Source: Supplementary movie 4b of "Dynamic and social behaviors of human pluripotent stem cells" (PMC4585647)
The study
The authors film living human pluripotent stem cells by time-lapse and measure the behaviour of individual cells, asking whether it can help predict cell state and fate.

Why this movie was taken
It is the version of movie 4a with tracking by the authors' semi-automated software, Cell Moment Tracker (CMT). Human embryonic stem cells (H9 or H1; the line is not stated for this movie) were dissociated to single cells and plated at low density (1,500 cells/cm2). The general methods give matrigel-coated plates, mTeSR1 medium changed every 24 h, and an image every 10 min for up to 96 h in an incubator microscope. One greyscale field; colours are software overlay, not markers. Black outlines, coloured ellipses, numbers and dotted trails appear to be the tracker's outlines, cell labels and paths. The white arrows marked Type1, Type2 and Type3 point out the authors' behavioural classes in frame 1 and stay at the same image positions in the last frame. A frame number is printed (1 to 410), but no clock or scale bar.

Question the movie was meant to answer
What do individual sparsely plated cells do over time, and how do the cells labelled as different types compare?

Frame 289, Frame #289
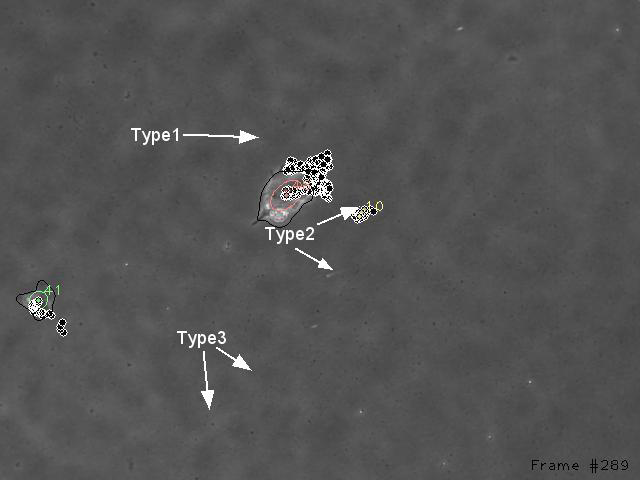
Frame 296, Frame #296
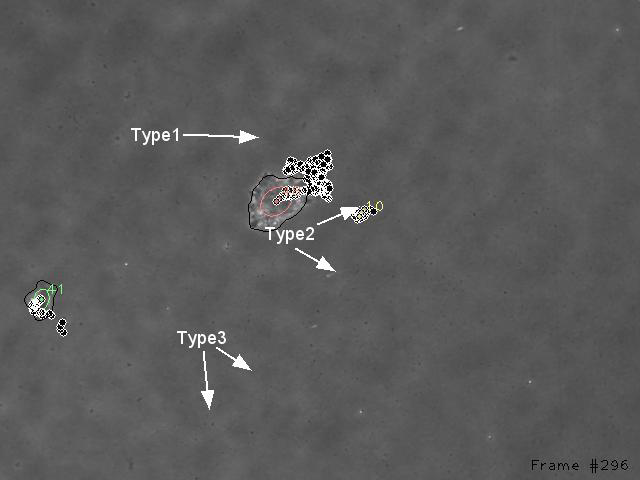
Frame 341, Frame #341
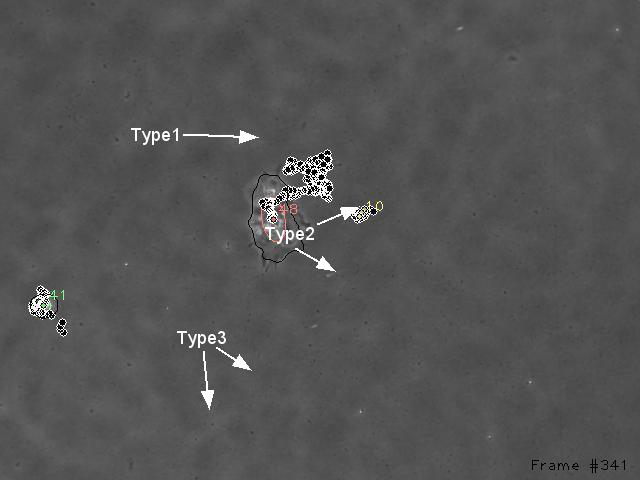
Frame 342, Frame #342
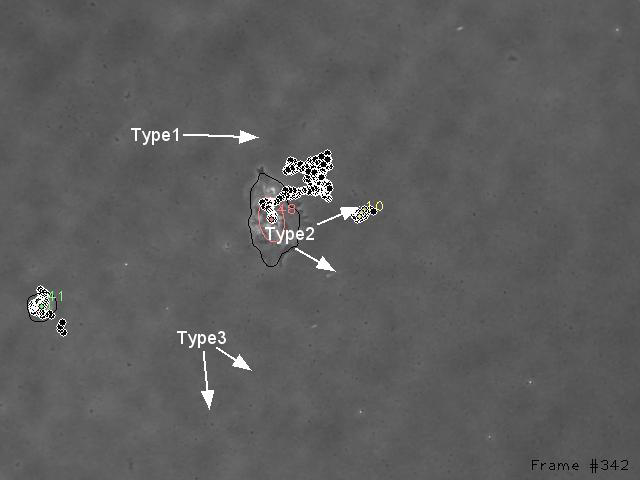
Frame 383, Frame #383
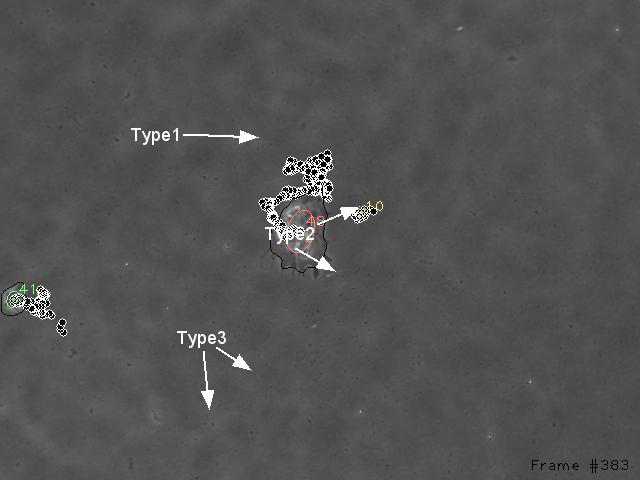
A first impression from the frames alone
The late abrupt crawl of the colony falls where a third daily medium change would be expected. Seen: synchronous clearances at frames 131-132 and 267-268 are 136 frames apart. Adding 136 gives frames 403-404. The notes record a sharp inward pull of the lower margin by frame 404, and the sheets show the colony displaced and re-fronted between frames 398 and 410. Cells pull in their arms at the first clearance, and the colony falls to about half its area from about frame 272, soon after the second. Established: medium was changed every 24 h. Inference: feeding, through shear, temperature, pH or fresh factors, may trigger contraction and repolarisation, so some apparently spontaneous spreading cycles may be entrained by handling. Little loose debris was left late on, so a third change would lack the obvious clearance signature.

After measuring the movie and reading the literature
Late colony crawl shows no feeding signature
One stem-cell colony does crawl faster near the end of the film, but the dish shows none of the position and brightness jumps that mark both medium changes seen earlier, and the crawl begins about ten frames before the predicted time, so a third medium change is unlikely to explain it.

No feeding log, mock-fed control or second colony exists, so the cause of the crawl cannot be tested directly. What can be tested is whether the dish shows a medium change when the first reader predicted one.

Sparse human embryonic stem cells were filmed, and loose debris vanishes in single steps at 131-132 and 267-268. The Methods give 24-hourly perfusion changes. In movie 4a, the unmarked copy of this field, both clearances are accompanied by a field jump, a flash above the usual brightness cycle and a disturbed background. Across all 411 frame transitions, jumps of at least 0.8 pixel occur only at frame 2, 130-133 and 268-269. At 403-404 none of the three signatures appears; the largest jump in 390-412 is 0.22 pixel. These measures do not depend on debris. One caution: a clearance in movie 2 had only a 0.5 pixel shift, so a gentle exchange is not wholly excluded.

The crawl is real, in one colony. Its 61-pixel displacement over 16 frames is the largest after frame 200. The vertical turn is best fitted at frame 390, and 31.7 pixels are covered between 392 and 403. Against this reading, horizontal speed rises at 402-403. Margin pulls as large as that at 404 also occur near 210, 235 and 261, when no change is visible. The second clearance was not followed by a crawl: 12.9 pixels in the next 16 frames, against 32.7 before.

The schedule is weak support. Fig. 1a gives 10 minutes per frame, so 136 frames are 22.6 h. In three sister movies clearances fall at 12.2 h, 42.8 h, and 16.8 and 49.8 h.

Contraction after a clearance is inconsistent. It was seen in 2 of 4 measured events: frame 132 here, partly through debris loss, and briefly in movie 11 at 300. It was absent at once after 268 and in movie 3a. The area drop after 268 continued a decline begun near 243 and was steepest when rounded cells appeared.

The best reading is spontaneous repolarisation, which is inferred. Figs 1-2 and S1-S3 do not relate shape or speed to feeding. The nearest opened paper, PMC4743914, already reports colony contraction after transfer into an imaging incubator. The proposed timing link is rejected and nothing new is established.

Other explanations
1. Third medium change at 403-404 drives the crawl: about 5%. For: 136-frame arithmetic, stated 24 h schedule, horizontal speed-up at 402-403. Against: 0 of 3 signatures, vertical onset about 390, no crawl after feed 2, irregular clearances in other movies.
2. Slow medium ageing late in each interval causes contraction: about 10%. For: area also falls over 243-267 and 392-406. Against: n=2 intervals in one colony, and margin pulls around 210 and 235 are mid-interval.
3. Stage, segmentation or overlay artefact: about 5%. For: the margin position at 404 is noisy (474, 488, 470, 482 over 404-407). Against: the background is stable to 0.22 px and the move is visible in the unmarked movie.
4. Separate question, that the halving after 268 was caused by feed 2: about 30%. For: follows by 2-3 h. Against: earlier decline, no immediate response, bright rounded cells at 282-290.

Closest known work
PMC4743914 (opened) is nearest: hESC colonies on Matrigel in mTeSR contract for about 8 h after transfer to a BioStation CT, attributed to temperature/CO2 change; colony motion is also tracked. Same: handling followed by contraction. Differs: transfer rather than feeding; no entrained cycles. What is left as new here: nothing established.
PMC4110749 (opened): hESC motility classes and actomyosin contraction; no feeding response in the passages read.
PMC5428844 (not opened, search result): single and paired hESCs move as a diffusive random walk.
PMC4585647 (source, opened).
No paper on feeding-entrained crawling appeared in 7 searches.

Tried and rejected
Overlay-movie contrast steps (including 407) come from disappearing labels, so 4a was used instead. The 409 brightening as a delayed change: rejected, no jump and ordinary size. My first wording, that the whole crawl simply precedes 403, was narrowed: the vertical turn does, but horizontal speed rises at 402-403. Field jump as a universal feeding marker: rejected, weak in movie 2 and near noise for movie 11 at frame 300. First 3a tracking failed. Segmentation before frame 200 merges neighbours and was left out of displacement statistics. A check ran out of memory; a check was empty.

